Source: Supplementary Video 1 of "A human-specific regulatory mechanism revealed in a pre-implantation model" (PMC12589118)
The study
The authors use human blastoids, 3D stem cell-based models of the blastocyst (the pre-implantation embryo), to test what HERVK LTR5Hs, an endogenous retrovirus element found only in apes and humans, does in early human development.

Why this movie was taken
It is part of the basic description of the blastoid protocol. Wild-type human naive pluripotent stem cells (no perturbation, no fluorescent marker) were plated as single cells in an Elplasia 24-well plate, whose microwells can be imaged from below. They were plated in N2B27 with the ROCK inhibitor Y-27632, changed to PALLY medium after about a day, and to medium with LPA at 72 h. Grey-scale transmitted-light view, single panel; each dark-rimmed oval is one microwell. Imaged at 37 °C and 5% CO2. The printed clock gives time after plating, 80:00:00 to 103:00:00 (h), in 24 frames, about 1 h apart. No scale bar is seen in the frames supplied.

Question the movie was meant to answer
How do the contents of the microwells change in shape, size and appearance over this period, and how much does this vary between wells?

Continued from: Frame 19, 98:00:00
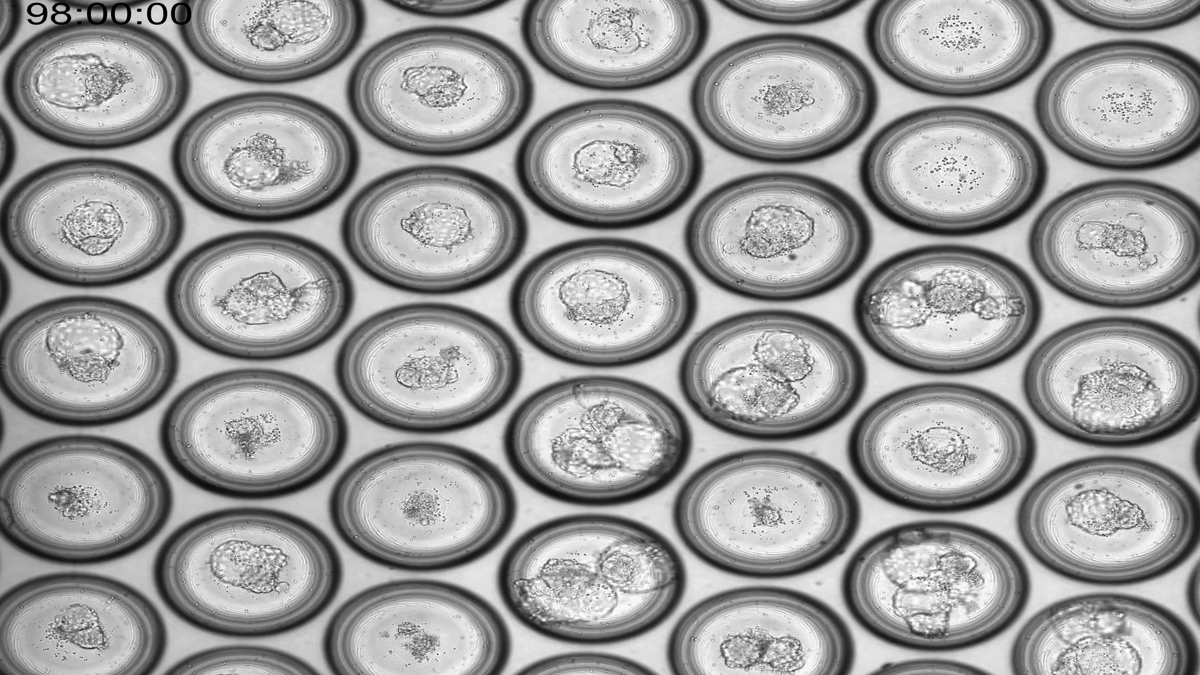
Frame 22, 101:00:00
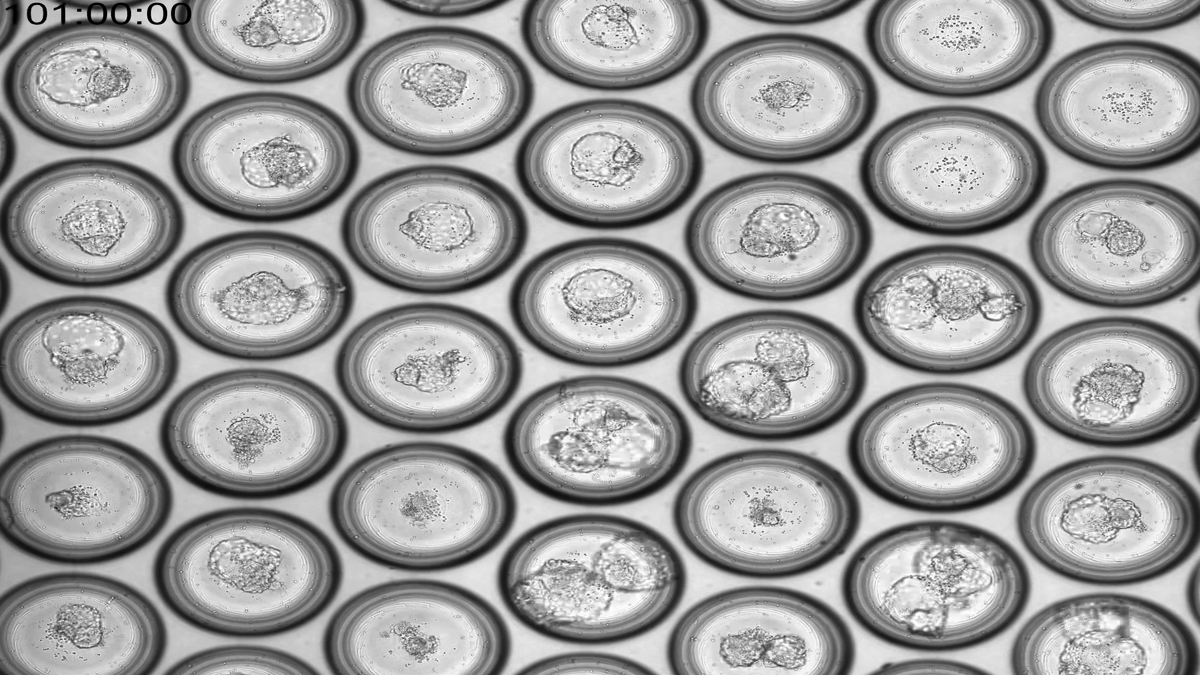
Many aggregates now show a clear cavity beside a compact cell group, while at least one large body loses volume. The fourth-column aggregate near the top, already hollow for hours, grows by nearly a fifth in outlined area and rounds up, with its dense cells drawn into a tighter group at the wall. The lower right-column one shows a clear interior bounded by a second inner contour from 100 h. Probably the outer epithelium keeps pumping fluid while adhesion holds the inner cells together.

The large right-edge body narrows abruptly between 98 and 99 h, losing about a fifth of the width of its pale part in one hour, and turns denser; a small pale lobe then clears at its lower end by 101 h. Its dense cap and attached debris keep their places throughout, so deflation explains this better than rolling. Cultured human blastocysts also collapse, and most re-expand gradually within about 3 h (PMC11247853). Here the overall width has not recovered two hours later.

The small aggregate near the top of the right column has a rounder, larger vesicle from 99 h. In the upper-left well, the compact granular group persists beside its cavity, now with a sharper rounded border, possibly inner-cell-mass-like.

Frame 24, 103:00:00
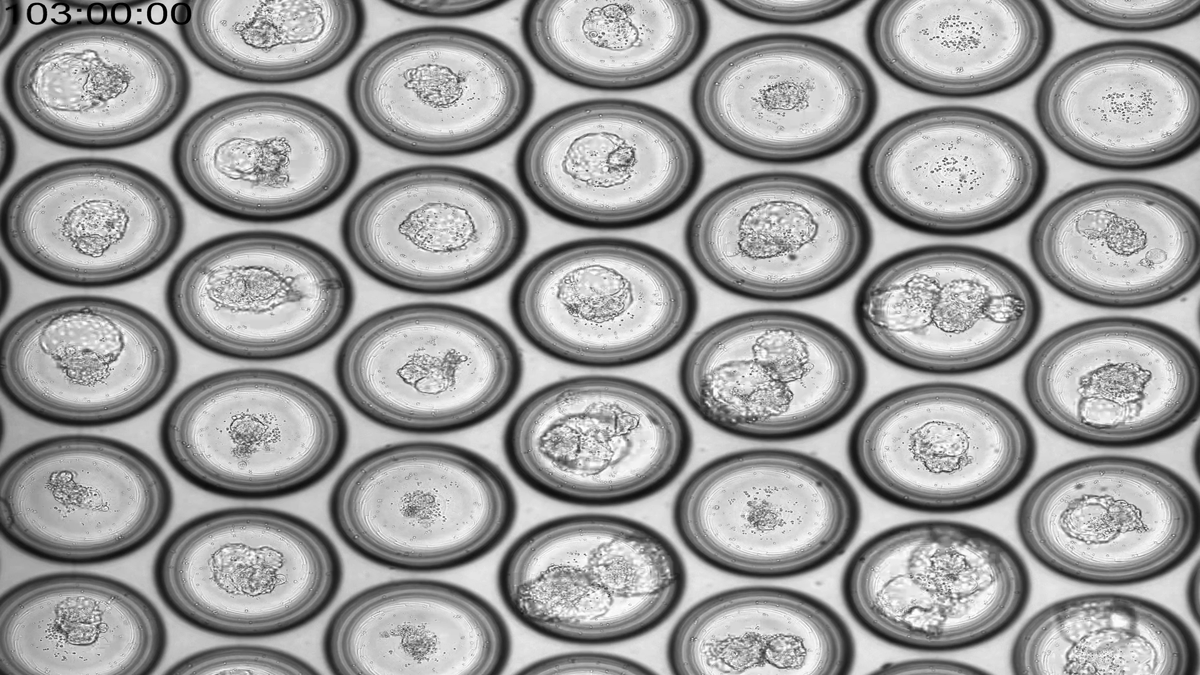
The unperturbed aggregates end the run at very different stages: many are stable cavity-and-cell-group structures, others are still inflating, collapsed or dense. Near the top of the fourth column, the clear body keeps a compact, round cell group against its wall, among the closest matches here to a blastocyst. The upper-left body and the one at the top edge of the fourth column have the same plan.

In a small third-column aggregate, a pale lobe clears into a sharp-walled vesicle by 102 h, so cavitation is still progressing late. The large right-edge body shows a rounded, pale vesicle at its lower end, consistent with partial refilling, though its overall width has not recovered. In the second column, rolling hides and then re-exposes a smooth swelling beside knobbly cells.

In the multi-lobed central well, the big pale right body slides across its neighbours between 101 and 103 h. Its blurred but complete round outline still overlies them at the end, so it has moved out of focus and not obviously collapsed. The vesicle near the top of the right column stays round, with a small granular patch on its wall. Speck-only wells never developed. Cell survival and epithelial sealing probably contribute to this spread, but shape alone cannot establish cell identities.

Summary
Human naive stem cells build a blastocyst-like structure in steps: they adhere, the outer cells probably become a sealed trophectoderm-like epithelium, and ions pumped inward draw water into a cavity beside an inner cell group. That mechanism comes from other work, since this movie shows only shape. At 80 h, most aggregates were compact and knobbly, but several, such as the upper-left body, already had a pale half and a dense half. From 83 to 98 h, isolated bodies smoothed and swelled steadily, and pale swellings beside persistent dense groups became common, as in the mid-height left-column body. Outlined area roughly doubled by the end in eight well-isolated bodies (about 1.8- to 2.5-fold), including small ones. Swelling was not always kept: two thin-walled vesicles deflated between 89 and 90 h, and the large right-edge body lost about a quarter of the width of its pale part between 97 and 99 h. At 103 h, the fourth-column body near the top and the upper-left body, each with a clear cavity and a compact cell group, were among the closest matches to a blastocyst. Some debris-bound clusters stayed dense, and the speck-only wells never developed.

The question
The movie answers this partly. Many aggregates change from knobbly clumps to smoother, larger bodies with a pale, probably fluid-filled part, clearest when 80 and 83 h are compared with 98 and 103 h. Variation is wide: single cavitated bodies, joined bodies in shared wells, small dense clusters and wells with only specks all coexist at 103 h. By eye, about 21 of 32 cell-containing wells then hold at least one clear swelling beside denser cells, a rough count without markers. Timing also differs: the upper-left body had its pale side at 80 h, while the two top fourth-column ones opened around 90 to 92 h. Starting size is a weak guide, because small bodies grew as many-fold as large ones and only the clusters buried in debris stayed flat. Rolling, tilt, focus and crowding limit volume estimates, and cell identities cannot be read without markers.

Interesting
1. The large right-edge body widens until 97 h, shrinks sharply by 99 h, then forms a pale vesicle by 103 h without regaining its width. It probably leaked and partly refilled, as cultured human blastocysts can (PMC11247853). Fairly sure of the shrinkage, because its dense cap stayed in place. Test with minute-scale 3D imaging, a dextran leak assay and a Na⁺/K⁺-ATPase inhibitor.

2. Bodies sharing a well press together yet keep sharp boundaries, and the lower central pair separates and touches again between 91 and 97 h. Polarised outer surfaces may resist fusion. The separation is clear, renewed contact is likely in this flat view, and the cause is a guess. Test by mixing differently labelled aggregates before and after polarisation, staining E-cadherin, ZO-1 and aPKC.

3. Bright spots dot many swollen walls, such as the third-column oval at 98 to 103 h. They could be outer cells focusing light or small fluid pockets. They stay numerous and separate as the swellings enlarge, which favours cells, but this is not settled. Test with membrane and nuclear reporters, plus a fluid-phase dye, in confocal time-lapse.

